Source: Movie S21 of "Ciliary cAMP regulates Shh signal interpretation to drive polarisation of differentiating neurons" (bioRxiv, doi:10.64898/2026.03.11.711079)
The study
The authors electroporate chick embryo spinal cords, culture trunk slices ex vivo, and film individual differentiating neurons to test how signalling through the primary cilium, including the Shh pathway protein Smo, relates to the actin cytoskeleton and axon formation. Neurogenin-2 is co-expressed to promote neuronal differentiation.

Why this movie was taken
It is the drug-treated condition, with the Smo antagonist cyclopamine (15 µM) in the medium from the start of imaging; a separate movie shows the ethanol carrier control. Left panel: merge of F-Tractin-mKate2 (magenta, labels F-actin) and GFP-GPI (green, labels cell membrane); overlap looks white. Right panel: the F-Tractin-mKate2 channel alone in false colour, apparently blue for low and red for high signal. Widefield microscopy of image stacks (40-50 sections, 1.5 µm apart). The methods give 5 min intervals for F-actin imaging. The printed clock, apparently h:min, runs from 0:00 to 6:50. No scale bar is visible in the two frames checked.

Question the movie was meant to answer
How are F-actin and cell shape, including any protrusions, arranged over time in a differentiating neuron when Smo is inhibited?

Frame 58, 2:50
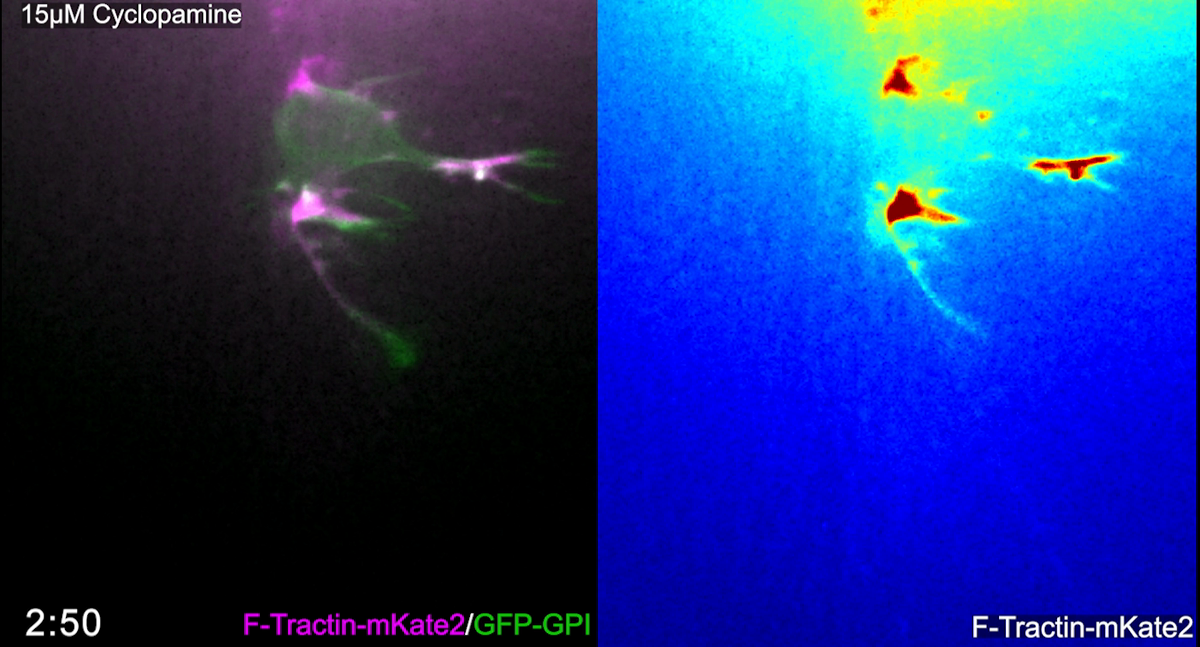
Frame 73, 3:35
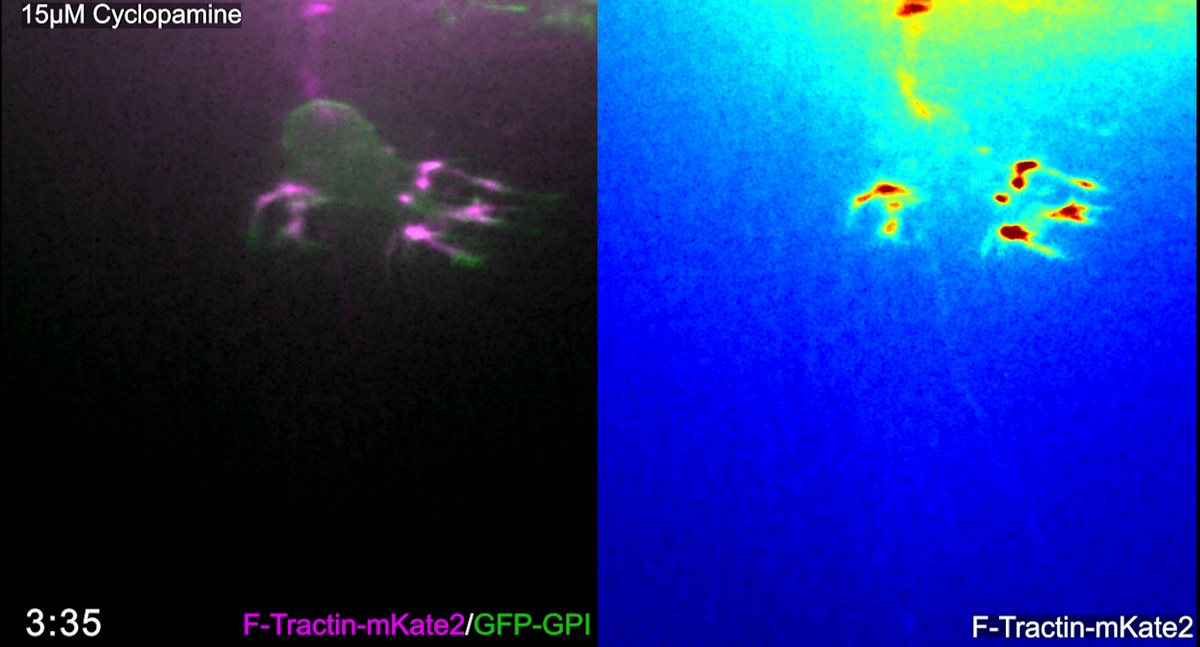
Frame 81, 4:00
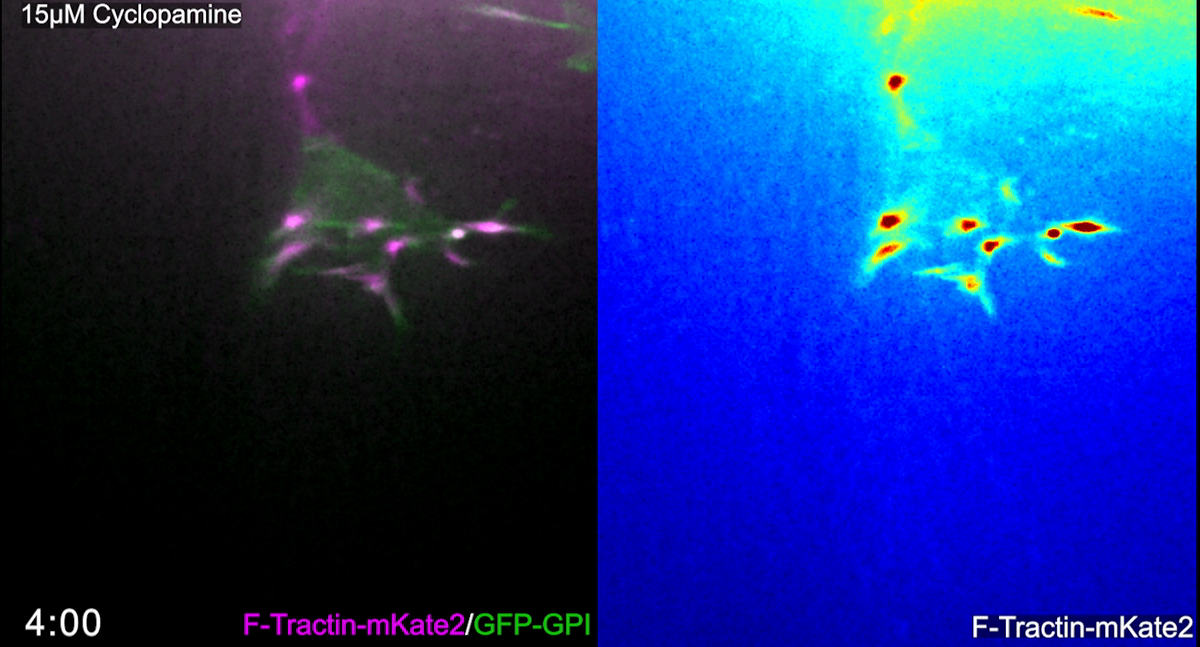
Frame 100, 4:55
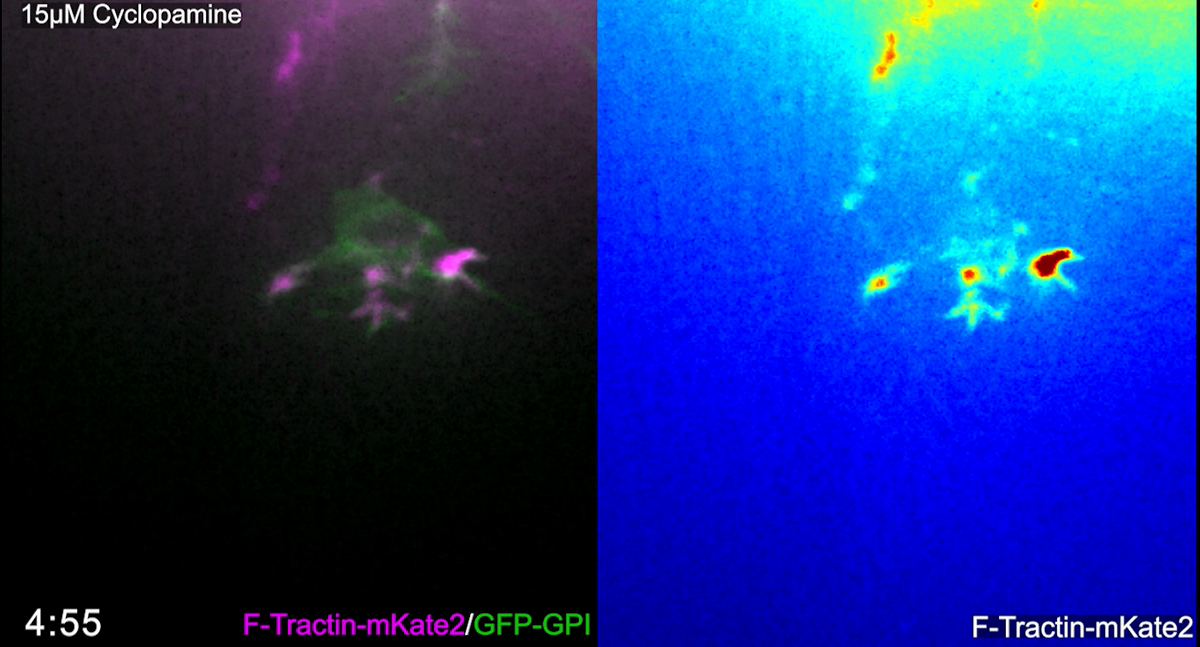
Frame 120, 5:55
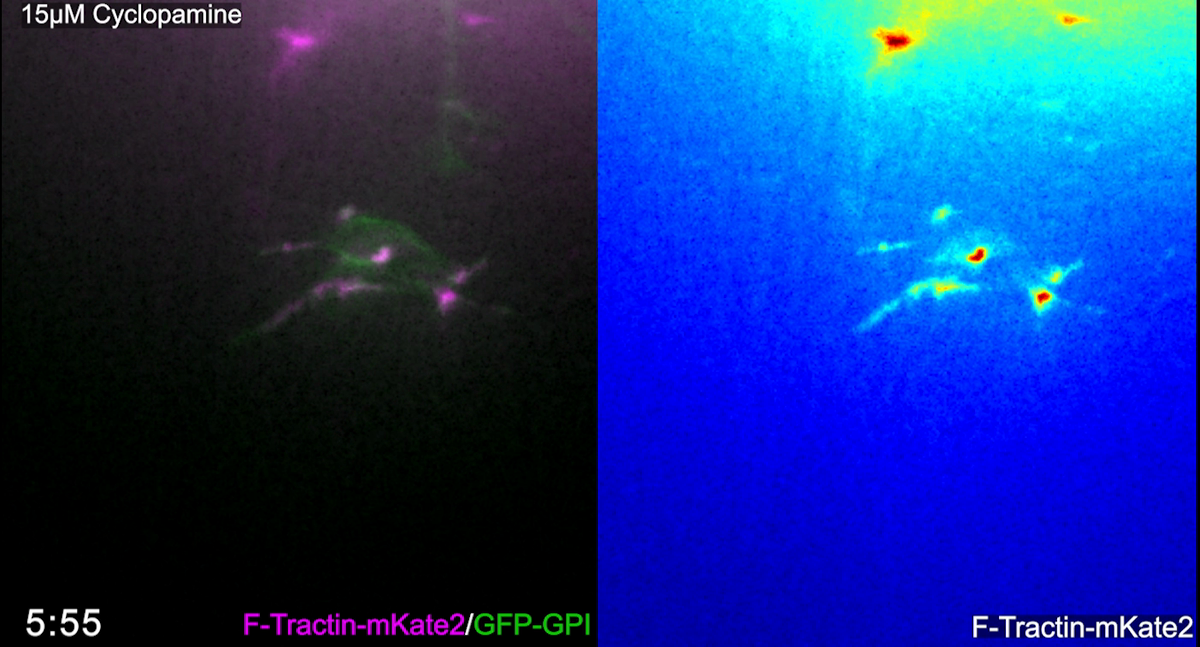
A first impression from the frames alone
The longest-lived later arm appears to arise where the collapsed process was rooted. Seen: at 3:05 the dense F-Tractin focus at the root of the failing process sits at the front, margin-side corner of the soma. At 3:15 the focus has dispersed and a forked pair of actin-lined protrusions stands at nearly the same position relative to the soma. That fork merges into one arm by about 4:15, and the arm lasts to the end of the movie. Inference: collapse may remove the shaft but leave a local polarity or adhesion mark that favours regrowth. The neuron would then be less completely reset than its multipolar shape suggests. If so, Smo inhibition could impair shaft maintenance while sparing site memory. Alternatively, this corner simply touches the most adhesive substrate.

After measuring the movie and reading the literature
Collapsing axon's base carries over as side arm
In one drug-treated newborn neuron, the fork that leads to a lasting arm is already growing from the base of the failing axon five to ten minutes before the shaft disappears, so no "memory" of a vanished site is needed to explain where it sits.

First, what is missing: this is one cell in one projected movie. No second cyclopamine movie is listed, depth cannot be seen, and no polarity marker is present, so neither a cause nor a Smo effect on site choice was tested.

A newborn chick spinal neuron in cyclopamine loses its long axon-like process and becomes multi-armed. The first reader saw an arm at the old root and suggested that a mark of the lost process survives there.

The place is right. At 3:05 the dense F-actin focus lies at the lower-left soma corner, 109° from its centre; at 3:15 the fork there lies at 127°, with nearly the same image position. The time points around this step are real, separate images.

The order changes the reading. A left-pointing prong is on the focus at 3:05. At 3:10 both prongs and the thinning shaft are present together: shaft contrast 8.5 against a blank maximum of 3.0. At 3:15 the shaft is at blank level and the fork remains. So the fork starts five to ten minutes before the shaft is lost, and no memory of a vanished site is needed. The evidence is narrow: both prongs with the shaft are seen at one time point, the lower prong is detached at 3:05, an arc test missed the 3:10 shaft, and earlier left filopodia at 2:40-2:45 do not persist.

The later arm is real but less special than claimed. Its tip drifts to 148°, about 40° from the root. A connection to the soma is measurable through 4:45-5:10 but weak after about 6:10. The right side is also occupied at 45 of 45 time points, though with more turnover. A random arm in the occupied arc would fall within 22° of the root about a quarter of the time, within 43° nearly half.

Of four other movies, one SAG cell extends again from the pole it withdrew to, one GPR161-depleted cell grows elsewhere, and two are uninformative.

The paper shows this cell in Figs 4D and S4D and marks both root focus and later arm, without linking them. It and a zebrafish study place normal axon initiation baso-ventrally, which would favour this corner anyway. The nearest opened paper already reports cyclopamine collapse in 17 of 28 cells.

Verdict: carry-over from the axon base, about 65% likely for this cell, possibly helped by normal site bias.

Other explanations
(1) Normal site bias as sole cause, about 15% (and likely contributing): axons normally start mainly baso-ventrally (22/25 cells matured one such accumulation; zebrafish PMC9638849). Lower-left is taken as baso-ventral by inference. Against as sole cause: overlap with the shaft at 3:10.
(2) Chance position, about 10%: a single arm uniform in the occupied 185° arc lands within 22° of the root with probability about 0.24 (0.42 for either of two), within 43° 0.46 (0.71). One cell cannot exclude it.
(3) Projection overlap of prongs at another depth, about 5%: cannot be tested in a projected movie.
(4) Polarity or adhesion memory needed to explain regrowth, about 5%: not excluded, but it needs a gap between loss and regrowth, and at 5-min sampling none is seen. A basal-adhesion form has a precedent in laminin (PMC3087191, abstract only).
(5) Repeated or spliced frames: excluded at the key step.

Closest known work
Nearest opened: PMC7252506, same group and slice system; cyclopamine collapses axons within 4 h in 17/28 cells. Same: drug and collapse. Left as new: where an arm sits after collapse, in one cell; I found no such follow-up in the passages read.
PMC9638849 (opened): zebrafish spinal neurons restrict transient protrusions to a baso-ventral place where F-actin gathers and the axon starts. Same: site bias. Differs: normal first axon; no match for regrowth terms.
PMC3087191 (title/abstract only): laminin contact orients retinal axon emergence. Differs: not after collapse.
PMC5561650 (title/abstract only): severed Drosophila axons regrow from stump or dendrite. Same: growth from a retained base. Differs: injury.
PMC8899016 (title/abstract only): axonal filopodia are precursors of branches. Same kind of event; other cell and cause.

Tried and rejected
Automatic soma segmentation locked on to bright actin; hand-placed centres were used. Component roots merge with the soma, so only tips and the focus centroid are cited. An arc-crossing prong test missed the 3:10 shaft; a direct ridge scan with blank controls replaced it, and both results are reported. Faint red lines near x 330 at 3:10-3:30 (ridge 5.3-8.5 in F-Tractin but no matching GFP ridge) are probably another fibre; an old-shaft remnant is not excluded. The 'up-right' reach after 4:15 is contaminated by another cell. My earlier statement that left filopodia persist from 2:40 was dropped.

